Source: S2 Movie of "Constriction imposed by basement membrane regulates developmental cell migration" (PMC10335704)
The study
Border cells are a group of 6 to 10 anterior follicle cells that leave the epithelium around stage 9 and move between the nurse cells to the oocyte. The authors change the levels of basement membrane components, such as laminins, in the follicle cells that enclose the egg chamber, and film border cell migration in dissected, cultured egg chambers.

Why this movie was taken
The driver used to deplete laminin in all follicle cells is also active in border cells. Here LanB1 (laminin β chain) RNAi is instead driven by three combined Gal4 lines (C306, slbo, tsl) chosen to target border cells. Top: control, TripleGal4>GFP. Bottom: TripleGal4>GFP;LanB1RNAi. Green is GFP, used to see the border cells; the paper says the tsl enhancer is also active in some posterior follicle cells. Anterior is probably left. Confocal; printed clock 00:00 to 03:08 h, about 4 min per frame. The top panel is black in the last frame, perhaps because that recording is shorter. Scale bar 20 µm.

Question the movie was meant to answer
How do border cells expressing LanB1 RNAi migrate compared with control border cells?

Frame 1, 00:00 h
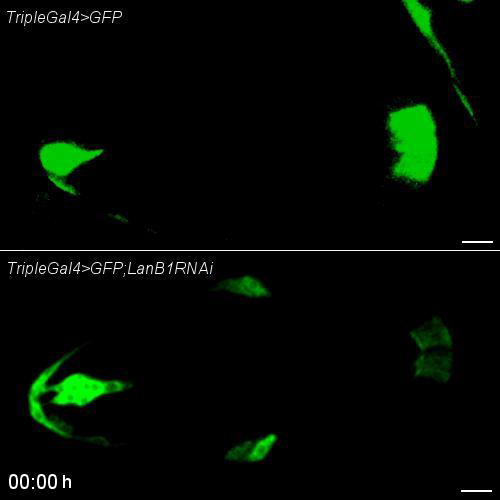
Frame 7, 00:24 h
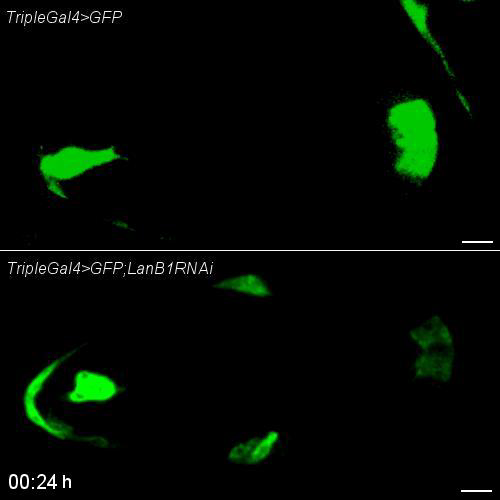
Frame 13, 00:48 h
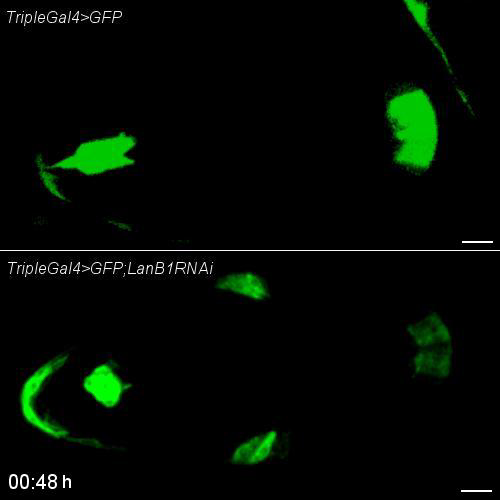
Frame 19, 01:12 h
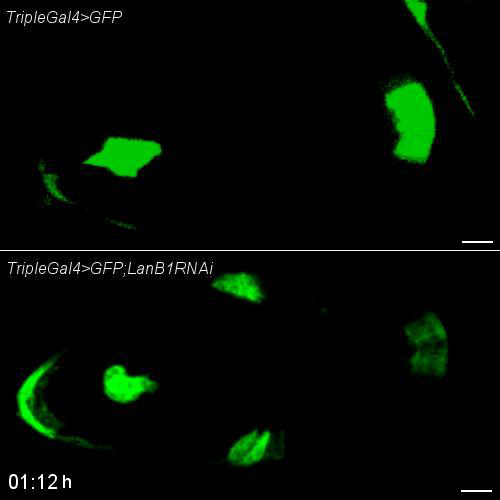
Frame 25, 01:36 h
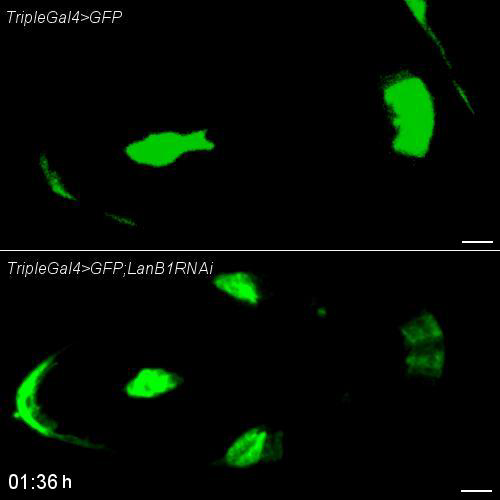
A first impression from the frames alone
The RNAi epithelium looks ahead of its border cells: a possible late start that speed alone would miss. Seen: RNAi flanking follicle cells are already GFP-positive at 00:00, about 55-57% of the way from anterior to posterior pole, while the border cells are still tied to the anterior epithelium. Control flanking cells become detectable only from about 01:52, at a similar relative position (about 53%), when the control cluster is well on its way. Established: border cell movement normally runs alongside posterior movement of the outer follicle cells, and the oocyte fills about half the chamber near stage 10A. Inference: if the flanking cells mark the border, the RNAi cluster detached late relative to its epithelium, so LanB1 RNAi or the driver combination could delay initiation while leaving later speed nearly normal. The notes treat stage only as a confounder of speed. Alternatives: normal variation between chambers, focal plane, or clipping of dim signal in the control panel, whose faint cells appear as speckle.

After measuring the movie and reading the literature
No clear late start of laminin-knockdown border cells
In one laminin-knockdown egg chamber, cells flanking the middle glow before the migrating cluster detaches, while in the one control they light up later, but they lie at about the same place wherever the two films can be compared, so the glow does not show that the knockdown cluster set off late.

The decisive test, comparing epithelium or oocyte with the cluster at detachment, cannot be run: control flanking cells are invisible then, and neither panel shows the oocyte edge. Everything below rests on one chamber per genotype.

What the first reader saw is real. At 00:00 two GFP-positive follicle cell patches flank the RNAi chamber at mean positions 0.54 and 0.51, while the border cells, at 0.125, are still joined to the anterior cap. In the control nothing is detectable there until about 01:48, with the cluster at 0.38.

The late-start inference is not supported. A cluster lagging its epithelium should meet flanks lying further posterior at the same point on its path. Where both can be measured (cluster at 0.42-0.50), flank midpoints are 0.542 in 6 control frames and 0.531 in 14 RNAi frames, and changing the threshold does not alter this. The visible front edge is further anterior in RNAi, 0.434 against 0.515, which is the wrong direction for a lag, although the dim control understates its own extent.

What differs is the GFP pattern. Both flanks outshine the posterior cells in 47 of 47 RNAi frames and in 0 of 14 control frames. Display scaling alone cannot reverse that order, despite the control's clipping. Driver balance, focal plane or chamber age could; the cause is untested. Slbo-Gal4 is described as active in border, posterior and centripetal cells, so flanking label is expected. That these patches are centripetal or leading columnar cells is inference.

Reference movies are mixed. In seven panels the oocyte edge lies at 0.60-0.72 near the start of migration (by eye), behind the flank midpoints, and in the nos control the dense epithelial front is near 0.5 with the cluster still anterior. Against my reading, the two laminin-depleted S1 panels have edges at 0.60 and 0.615, more anterior than four controls (0.647-0.715), but an abi RNAi chamber is also 0.616 and cluster positions are not matched. Also against it, GFP onset may mark age, the RNAi chamber is slightly longer, and its cluster took about 184 against 115 minutes over the shared path. No other movie opened uses the triple driver.

The source shows these stills in S3 Fig without comment and plots only speed. A referee said this movie and figure were not stage-matched. Suitable tests are published: lag behind the follicle cell front (PMC3700948) and oocyte length at delamination (PMC9519887).

I conclude that a known driver domain is seen with different brightness in two chambers, which may differ in age. A true delay remains possible, about 5%.

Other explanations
1) The RNAi chamber is simply older at detachment, by ordinary variation or sampling (about 32%). For: GFP onset and flank>posterior order could reflect age; RNAi chamber longer (281 vs 265 um); a referee criticised stage matching in this movie; if the flanks mark the oocyte edge, oocyte length would be roughly 100 um, above the 50-70 um at which 85% of wild-type clusters delaminate (PMC9519887). Against: equal midpoint at matched cluster position; oocyte edge is at 0.60-0.72 near the start in seven reference panels (by eye, +-8 px gives about +-0.02), so flank midpoints probably lie anterior to it. 2) LanB1 RNAi or driver load delays detachment (about 5%). Against: no positional lag seen; laminin not detected in migrating border cells according to the authors. For, weakly: the two laminin-depleted S1 panels start with the oocyte edge at 0.60 and 0.615, against 0.647, 0.70, 0.70 and 0.715 in four controls or wild types; but these deplete laminin in all follicle cells or the whole animal, clusters are not at identical positions, and tj>abi RNAi is also 0.616. 3) Clipping or focus alone (about 3%): real for onset time, but scaling cannot reverse the brightness order.

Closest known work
Nearest: PMC7589894 (opened by passages): slbo-Gal4 is active in border, posterior and centripetal cells; same labelled groups, no laminin. Left as new: nothing demonstrated, only an unexplained one-pair difference in GFP pattern. PMC3700948 (opened by passages): measures border cell lag from the follicle cell front, the proposed test, in miR-989 mutants. PMC9519887 (opened by passages): delamination timed by oocyte length, other genotypes. PMC10112906 (opened by passages): centripetal cells move normally with misplaced border cells; different question. PMC5507772 (opened by passages): laminin levels affect onset and speed of egg chamber rotation, not border cell detachment. PMC10335704 (source, opened): same movie, speed only.

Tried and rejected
Frame averages and window sums for hidden control flanks: nothing before frame 28, although the same measure finds them later and finds RNAi flanks at once; with a zeroed background this is not proof of absence. Automatic nucleus detection in S9 was too noisy, so the front was read by eye. Control drift (about 55 px up) removed by axis-relative coordinates. My earlier argument that linear gain cannot explain the ratio was replaced by the brightness-order test, which holds for any monotone scaling. My earlier remark that S1 tj>LanB1 RNAi shows no lag is withdrawn: both laminin-depleted S1 panels have a slightly more anterior oocyte edge than the controls, and their labels conflict with Fig 1. Dropped: inferring slower migration from one pair; S3 Fig D spans about 0.4-0.9 um/min for RNAi.

